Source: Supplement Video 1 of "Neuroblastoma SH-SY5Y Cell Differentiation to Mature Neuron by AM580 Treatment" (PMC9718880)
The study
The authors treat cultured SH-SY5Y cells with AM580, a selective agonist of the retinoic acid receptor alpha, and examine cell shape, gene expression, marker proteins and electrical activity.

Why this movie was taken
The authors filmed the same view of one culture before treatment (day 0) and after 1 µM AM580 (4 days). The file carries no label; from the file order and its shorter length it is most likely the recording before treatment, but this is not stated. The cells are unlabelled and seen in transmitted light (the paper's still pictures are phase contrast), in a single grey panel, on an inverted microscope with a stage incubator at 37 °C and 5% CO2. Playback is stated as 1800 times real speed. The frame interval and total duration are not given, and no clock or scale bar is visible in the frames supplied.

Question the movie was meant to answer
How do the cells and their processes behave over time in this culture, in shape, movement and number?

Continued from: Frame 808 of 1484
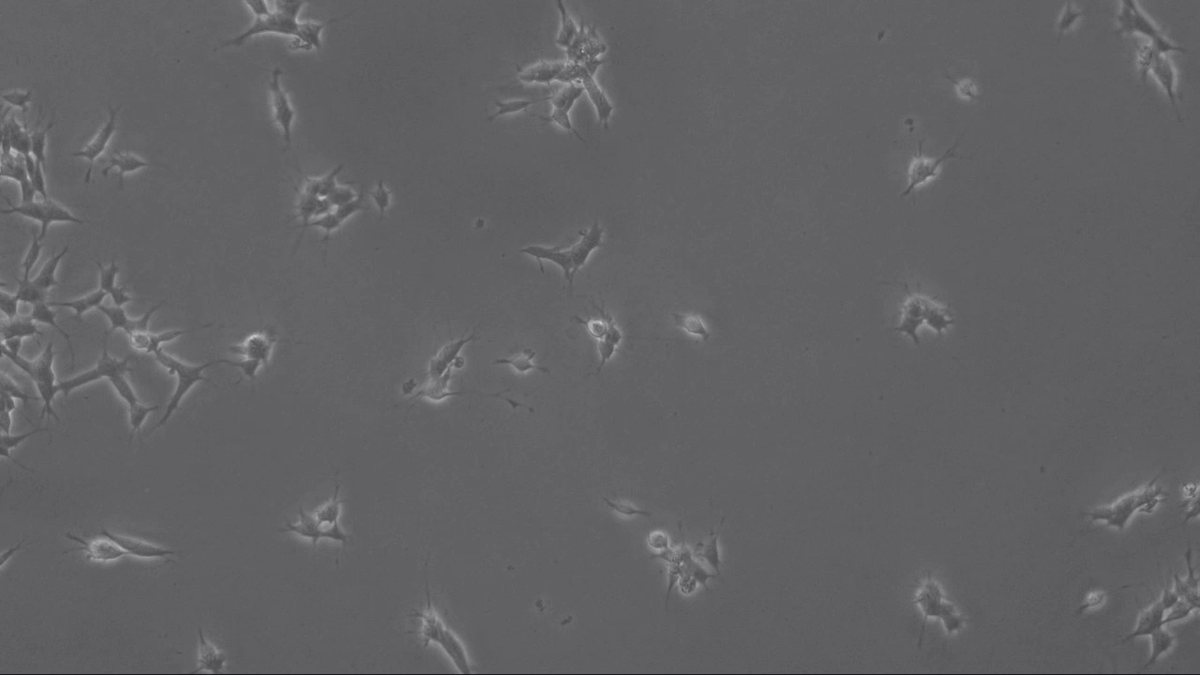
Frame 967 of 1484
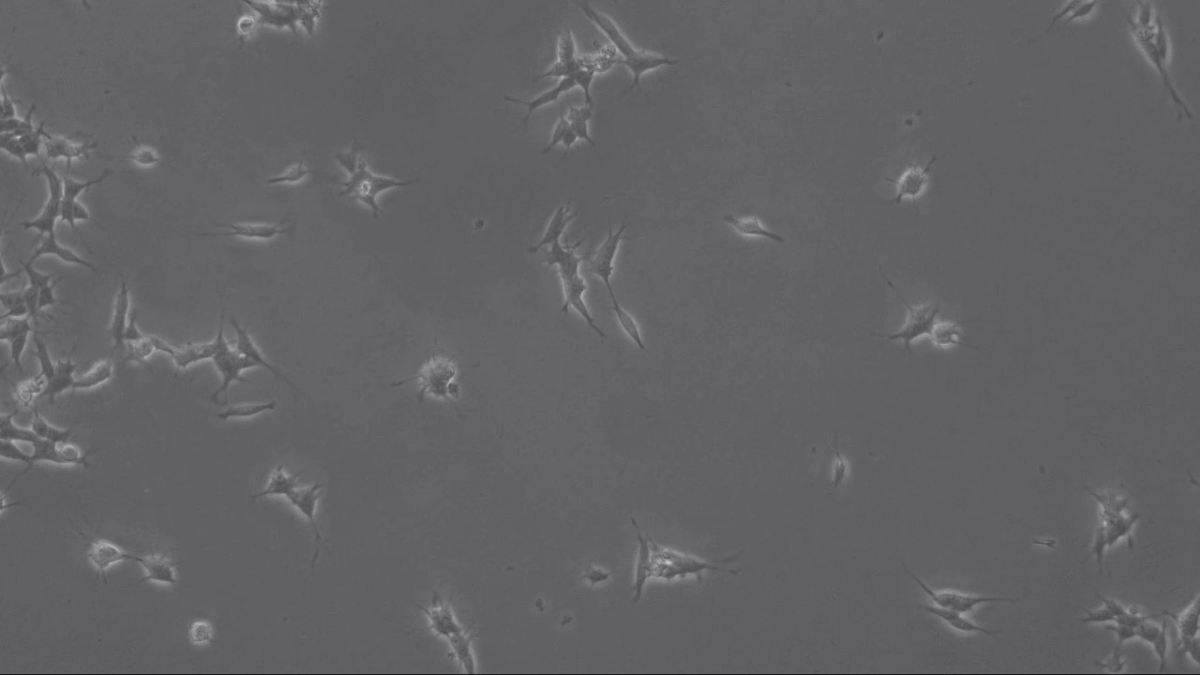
The cells at the left-hand colony's edge now advance as a connected chain, which outreaches its own attachment. The chain first takes in the rounded group ahead of it, then stretches into a line of short-armed bodies ending in multipolar cells. The colony-side contact thins and parts, nearly reconnects, and finally leaves the chain mostly intact but apart. Probably traction by the leading cells exceeds the weakest adhesion, while contacts within the chain hold.

Elsewhere, one small cell leaves the lower central group and migrates steadily up and away, showing that single cells can keep a direction. The splayed pair at the lower left parts, both cells round up and they respread to rejoin end to end, while the small mid-field cell rounds brightly for a time and respreads as one spindle. In these cells rounding looks like reversible loss of spreading.

Other rounded cells divide. One on the lower central group keeps a thin process while its body lengthens and pinches in two near frame 838, and the daughters flatten in line. A lone sphere near the lower edge, left of centre, is two-lobed from about 946, although its halves stay pressed together. The lower-right compact group resolves into two slender cells with longer processes, whose persistence is untested.

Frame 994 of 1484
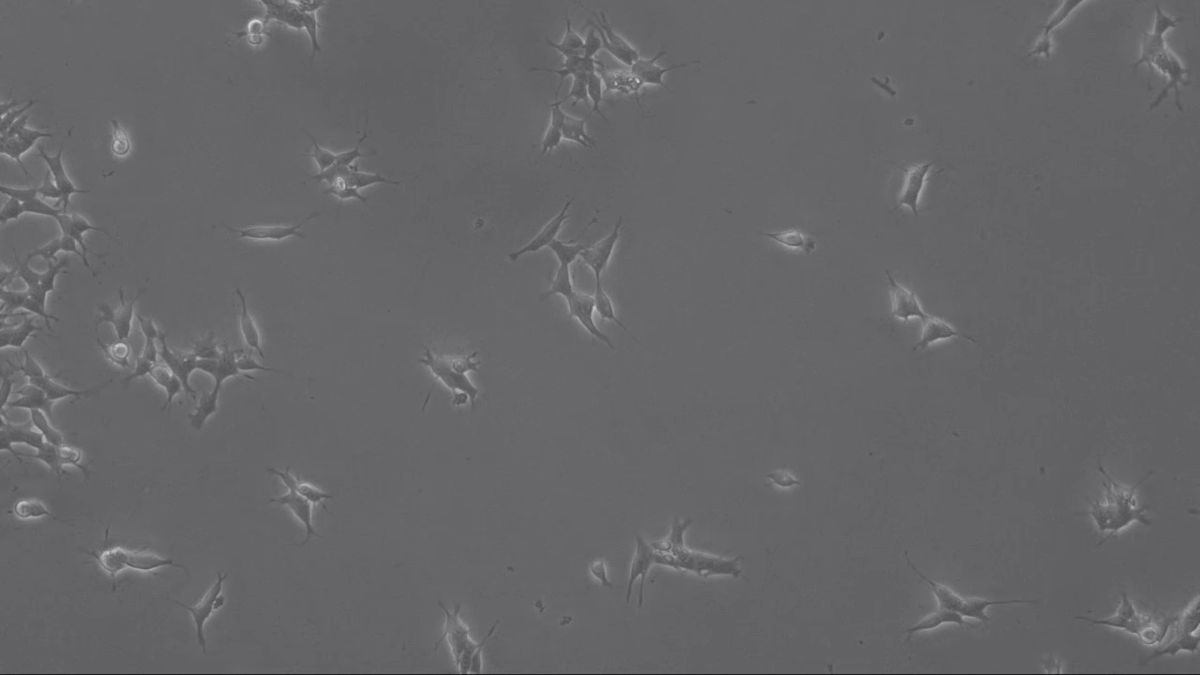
The detached chain now recruits cells one at a time, so groups also grow by transfer of individuals. A colony-edge cell reaches toward it, rounds brightly while a thin tether still links it to the colony, and is then carried across to the chain's near end as the tether is lost. Probably the rear contact yields while adhesion and traction on the chain side hold. Its smooth, bright sphere could be mitotic rounding, which would itself loosen its grip on the dish. The spindle below the chain rounds, respreads as a small flat cell and appears to join from beneath, while the chain itself folds into a more compact, branched group.

The bipolar cell above the chain shortens into a triangle, then becomes a spindle again, so its polarity is recoverable. Its small neighbour merges with the star-shaped group. The lone two-lobed body at the lower left respreads in one outline, so its two halves have not yet parted, and the round partner in the right-hand pair respreads singly. Below the group at the top edge, a rounded cell becomes two-lobed and so is probably dividing.

The central group opens around bare substrate. The lower-right slender pair keeps its long processes despite reshaping, making them more durable than most, though still short of proven neurites.

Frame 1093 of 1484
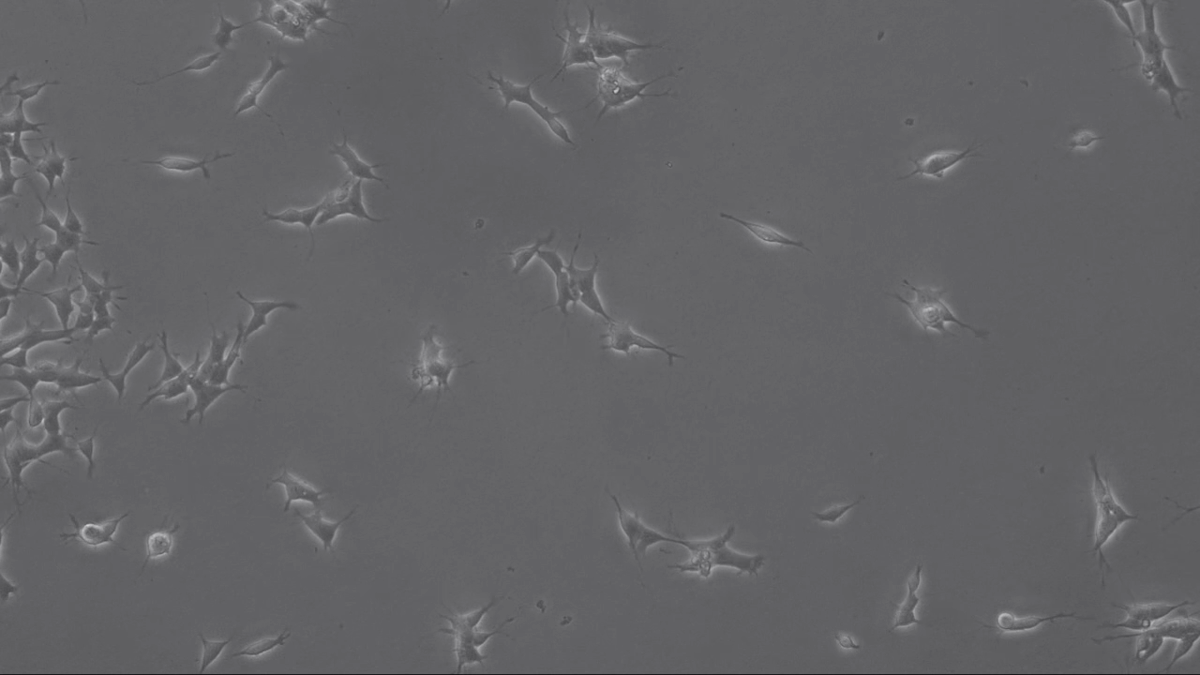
The detached chain fails to keep its recruits: it breaks within itself, and the cells at its near end, including the recently transferred round cell, drop back toward the colony. That round cell shows two lobes by frame 1006 and again near 1030, so it divides in transit, and its daughters appear to join the colony edge as part of a star-shaped cluster. The remaining group later gains a cell from the gap, stretches into a V and compacts. Recruitment is therefore reversible, probably because contacts give way wherever traction is greatest.

Two more divisions are clear. A rounded cell at the colony's lower edge lengthens and cleaves near 997. An isolated sphere near the colony's upper edge cleaves near 1009, and its daughters spread into two angular cells that move apart. Division is thus adding cells to the colony and to the open substrate.

The lower-right slender pair keeps its long processes at first, then withdraws them and breaks into short spindles and small rounded cells, so they were transient processes, not stabilised neurites. The slender cell at the lower left, whose earlier halves had stayed together, parts into two near 1012; one rounds and moves off, while the other meets a neighbour. By contrast, the mid-field spindle rounds briefly and re-elongates singly. A pair also leaves the upper cluster and stretches into a line.

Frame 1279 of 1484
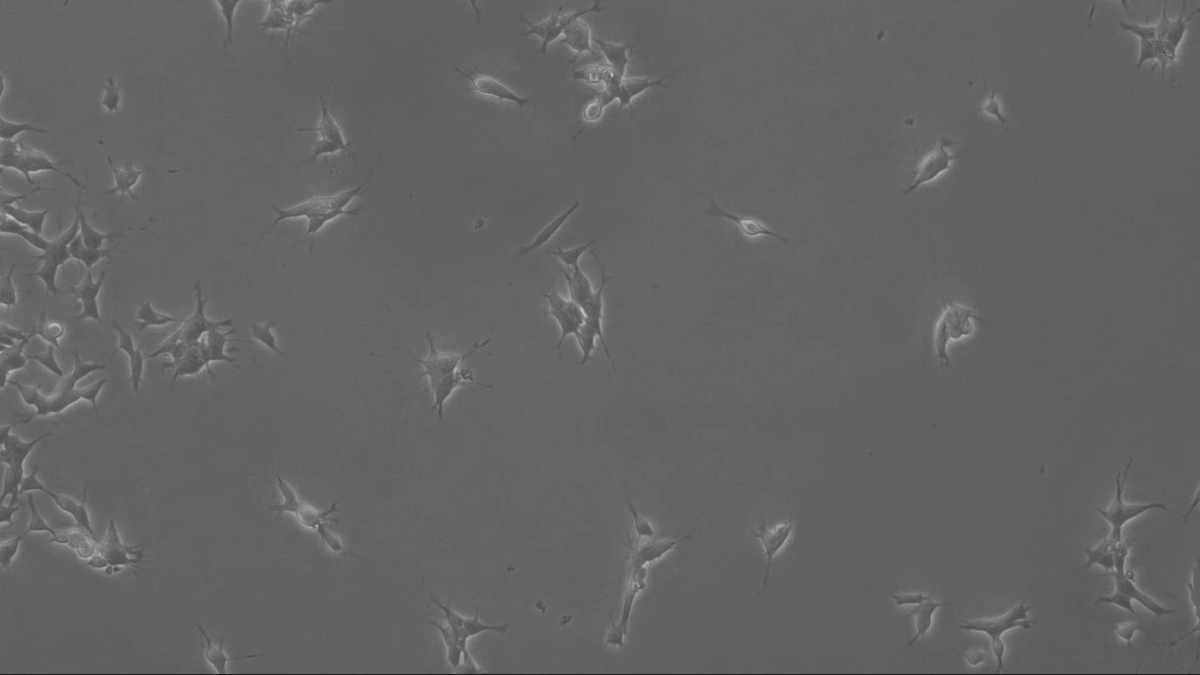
The detached group reconnects with the colony and loses it again, so the exchange runs both ways. First it compacts, then stretches into an arc toward the edge, where intervening cells complete a chain. The chain then parts, and its main body contracts into a rosette with single cells shed on both sides. Probably protrusion and adhesion make the bridge, and contraction empties its thinnest link.

The two rounded cells at the lower left respread, draw together and end up in a cluster against the colony edge. In the nearby pair, one cell separates, rounds, comes back onto its partner and pinches into two small spheres near frame 1204. Three bodies then spread where two had been, and one leaves as a spindle, so this rounding was mitotic. The pair that left the upper cluster returns to it, and one spindle leaves afterwards. At the lower right, the slender cell and the compact group merge into a branched chain of untested persistence.

The small spindle beside the lower central group shrinks to a bright sphere for about 80 frames, then dims. A larger cell from that group's outstretched arm reaches it, separates from the group and carries it on its surface. It was therefore replaced rather than respread, and is probably a dying cell or its remnant. No lasting neurite network is visible.

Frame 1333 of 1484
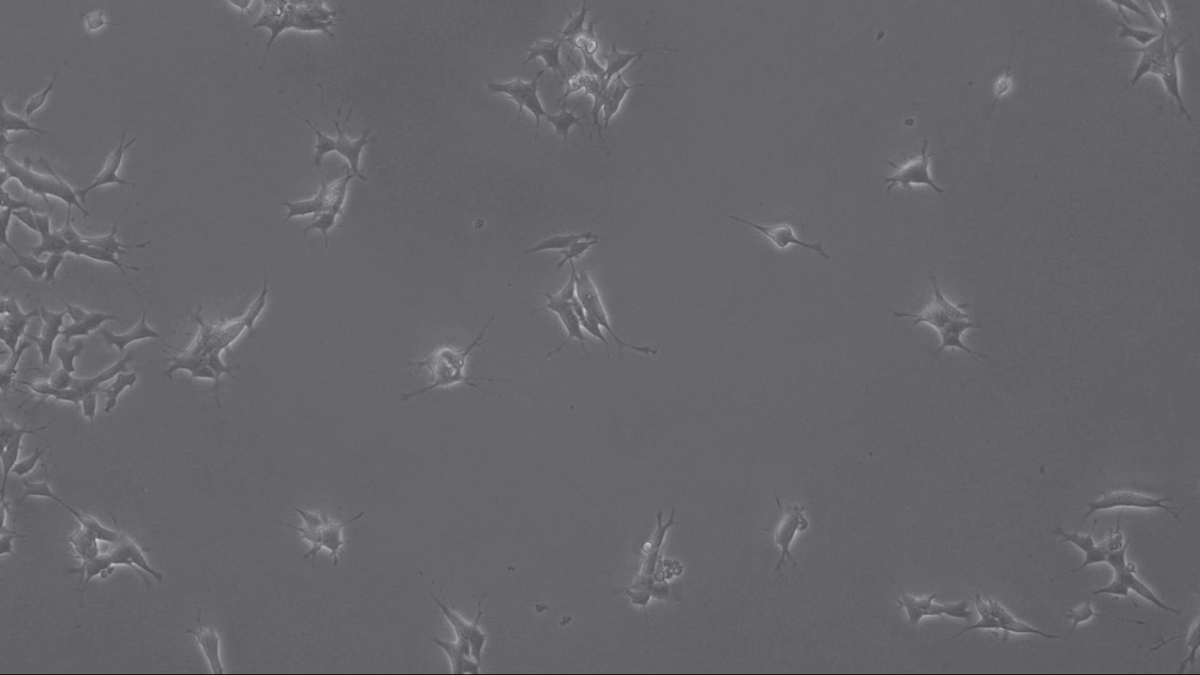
The cells recapture much of what they recently shed. The small cell right of the rosette rejoins it and becomes the end of an outward arm. The cells on its colony side reach toward the rosette, nearly bridge the gap, then fall back to the colony edge. Probably adhesion and traction on whichever side holds firmer decides where a cell ends up. The spindle that left the upper cluster is also taken back, and two groups above the rosette join.

Division is now unmistakable. At the base of the upper cluster, a sphere that had been smooth for nearly 30 frames lengthens at frame 1309 and is two equal lobes by 1312. One daughter keeps a link to the cluster while the other flattens and crawls below it. A rounded colony cell cleaves near 1294. The mid-field bipolar cell rounds while keeping fine processes and also pinches into two lobes at 1312, but by the end these lie within a single outline. Either cytokinesis failed or the daughters overlap.

The lower-right branched chain sheds its top cell as a separate spindle, and the compact body at the right respreads into a multipolar form.

In the lower central group, a small bright sphere arrives and sticks to the upper cell. From early in the interval, a grape-like cluster of round bodies buds out beside that group, possibly blebs of a dying cell, though loosely attached cells remain possible.

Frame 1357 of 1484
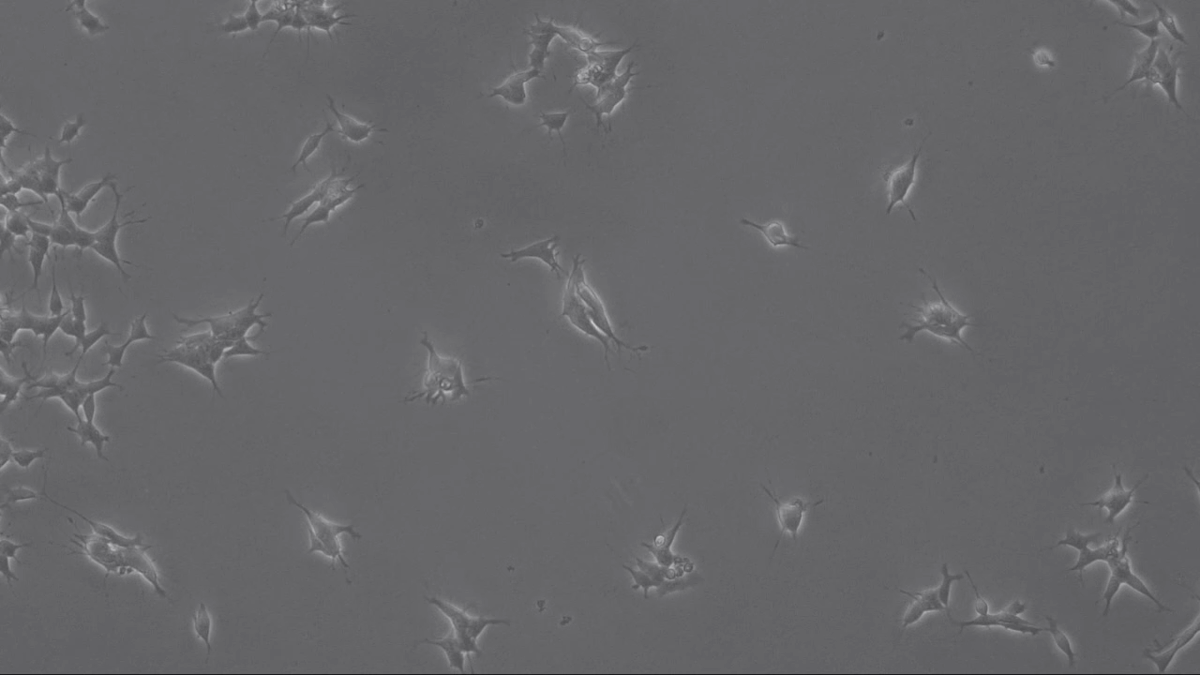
The cells undo several recent joins, showing that adhesion here stays reversible. The two groups above the rosette, noted as joined, separate again: the upper one splits into single cells and the lower one loosens into parallel spindles. The rosette draws in its outward arm and flattens into a broad, several-armed group. A colony-edge cell reaches it and holds contact for a time before the gap reopens, a brief touch that again never became a stable bridge. Probably contraction on the two sides parts their thin, young contact.

The colony recaptures a spindle of its own, which pulls free from its upper edge, compacts and rejoins lower down. The upper cluster opens into an arch around bare substrate. The small cell left below the arch is one daughter of the recent division there, so the cluster sheds newly made cells. Another rounded cell at the top of that cluster is two-lobed at the start of the interval and then flattens, probably a further division.

The mid-field bipolar cell elongates as one body, then rounds again with its processes kept and no cleft, so this second rounding is not a division. The grape-like bodies persist beside contracting neighbours in similar number, still compatible with a dying cell.

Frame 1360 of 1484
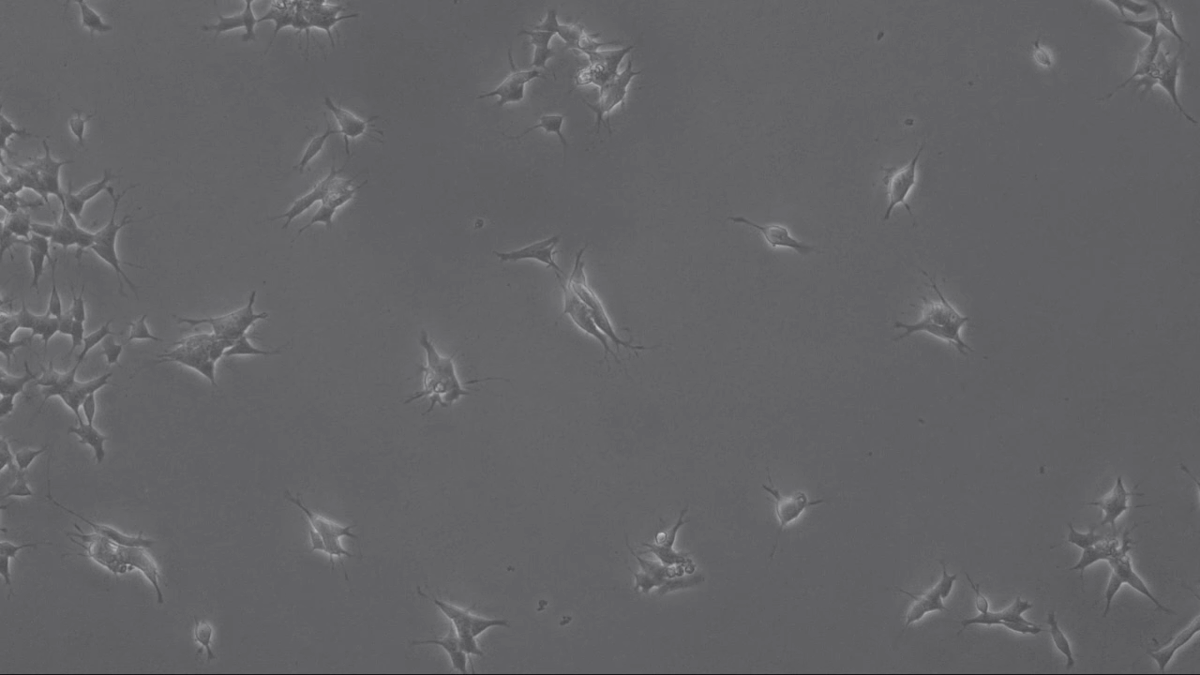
The cells mainly break thin links and redirect processes over this short interval, while the larger groups stay put. In the gap between colony and rosette, two small cells that were joined end to end separate: the lower one pulls in its spiky foot and compacts beside the colony edge, leaving its triangular partner alone. Their thin junction probably yielded as the lower cell contracted. The rosette stays broad and anchored, and the colony mesh is little changed.

The lower-right branched chain also loosens, its end spindle now standing apart and its left-hand cells drawn into a compact body, which argues further against a lasting network there.

Protrusion continues alongside this. The small cell shed by the upper cluster sends out a long, thin sideways process, and the multipolar cell above the parallel spindles pushes a new one down toward them. The mid-field bipolar cell starts to re-elongate in a single outline, so its latest rounding was brief and reversible. The grape-like bodies remain, their identity unresolved.

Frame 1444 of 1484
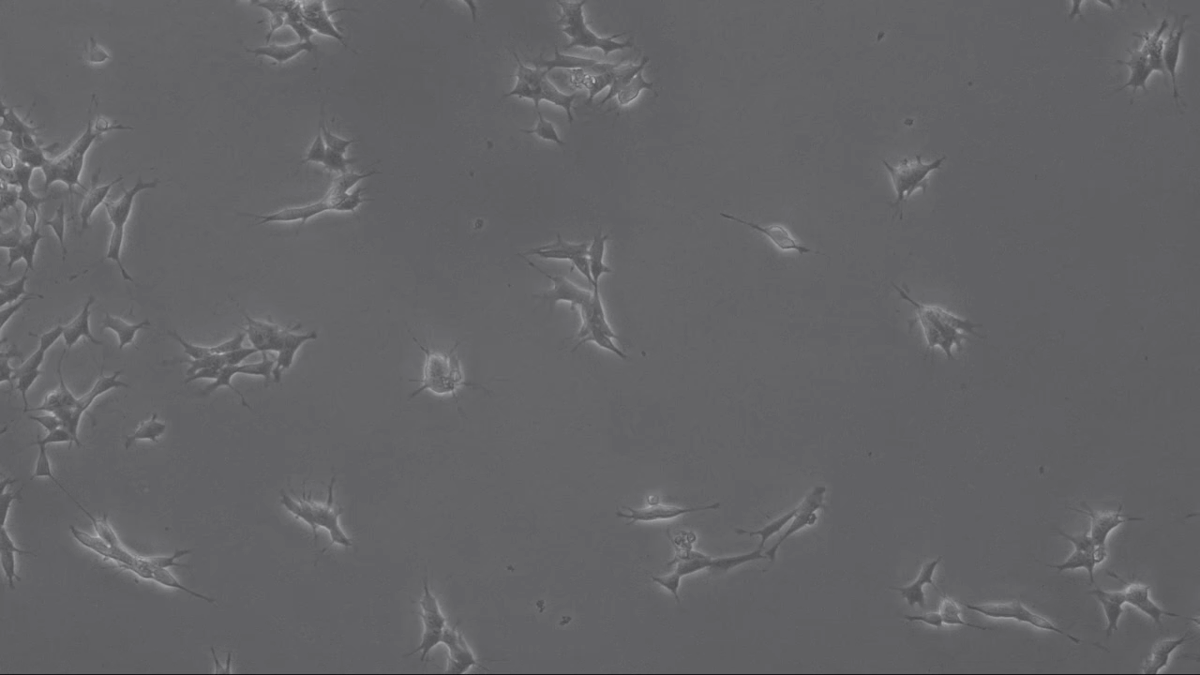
The colony's edge comes apart while the rosette only loosens, so the gap between them stays open. In the colony, cells open around bare substrate and stretch into a slender chain between its upper and lower parts. The chain then parts, leaving one edge cell as a separate long spindle. The rosette resolves into roughly parallel cells with slits between them, probably as traction along their long axes peels weak contacts without breaking the group.

The isolated cell beside the lower central group completes a division. It rounds by about frame 1378, stays a smooth sphere to 1402, and is cleft into two equal lobes by 1408. The daughters flatten together into a several-armed form, then draw out into two slender cells side by side, one of which touches that group's chain. Small round bodies stuck to the mother ride through the division, so they do not prevent it.

The lower central group also splits into a spindle and a lower chain. Round bodies remain attached to both, favouring adherent remnants or blebs over free cells. The upper cluster's arch closes to a ring, then collapses, and no lasting neurite network forms.

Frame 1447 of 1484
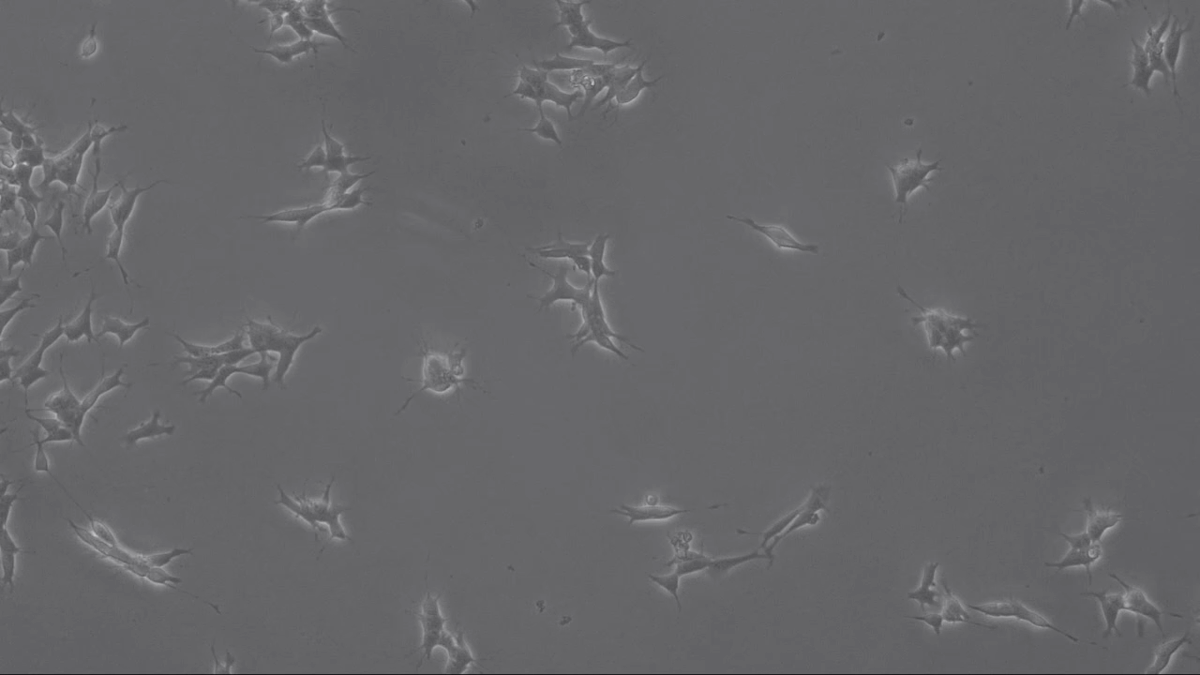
The cells spend this short interval probing and retracting at their tips, while bodies and groups hardly move, so protrusion again turns over faster than position. At the colony's edge two gaps narrow: a small triangular cell puts out a second foot and now seems to touch its neighbour, and a spindle higher up sends a thin process toward the colony's upper arm, which reaches down to meet it. Probably actin-driven tips find neighbours before any firm adhesion forms.

The long edge spindle thins its broad upper tip to a strand. Its body now looks two-lobed, so my "one edge cell" may be two cells end to end. The rosette keeps its place, drawing in its lower process.

Elsewhere, the group above the rosette extends a long upward spike, and the compact rounded body to the rosette's right lengthens a thin process. The mid-field bipolar cell flattens as a single spindle. No division is visible.

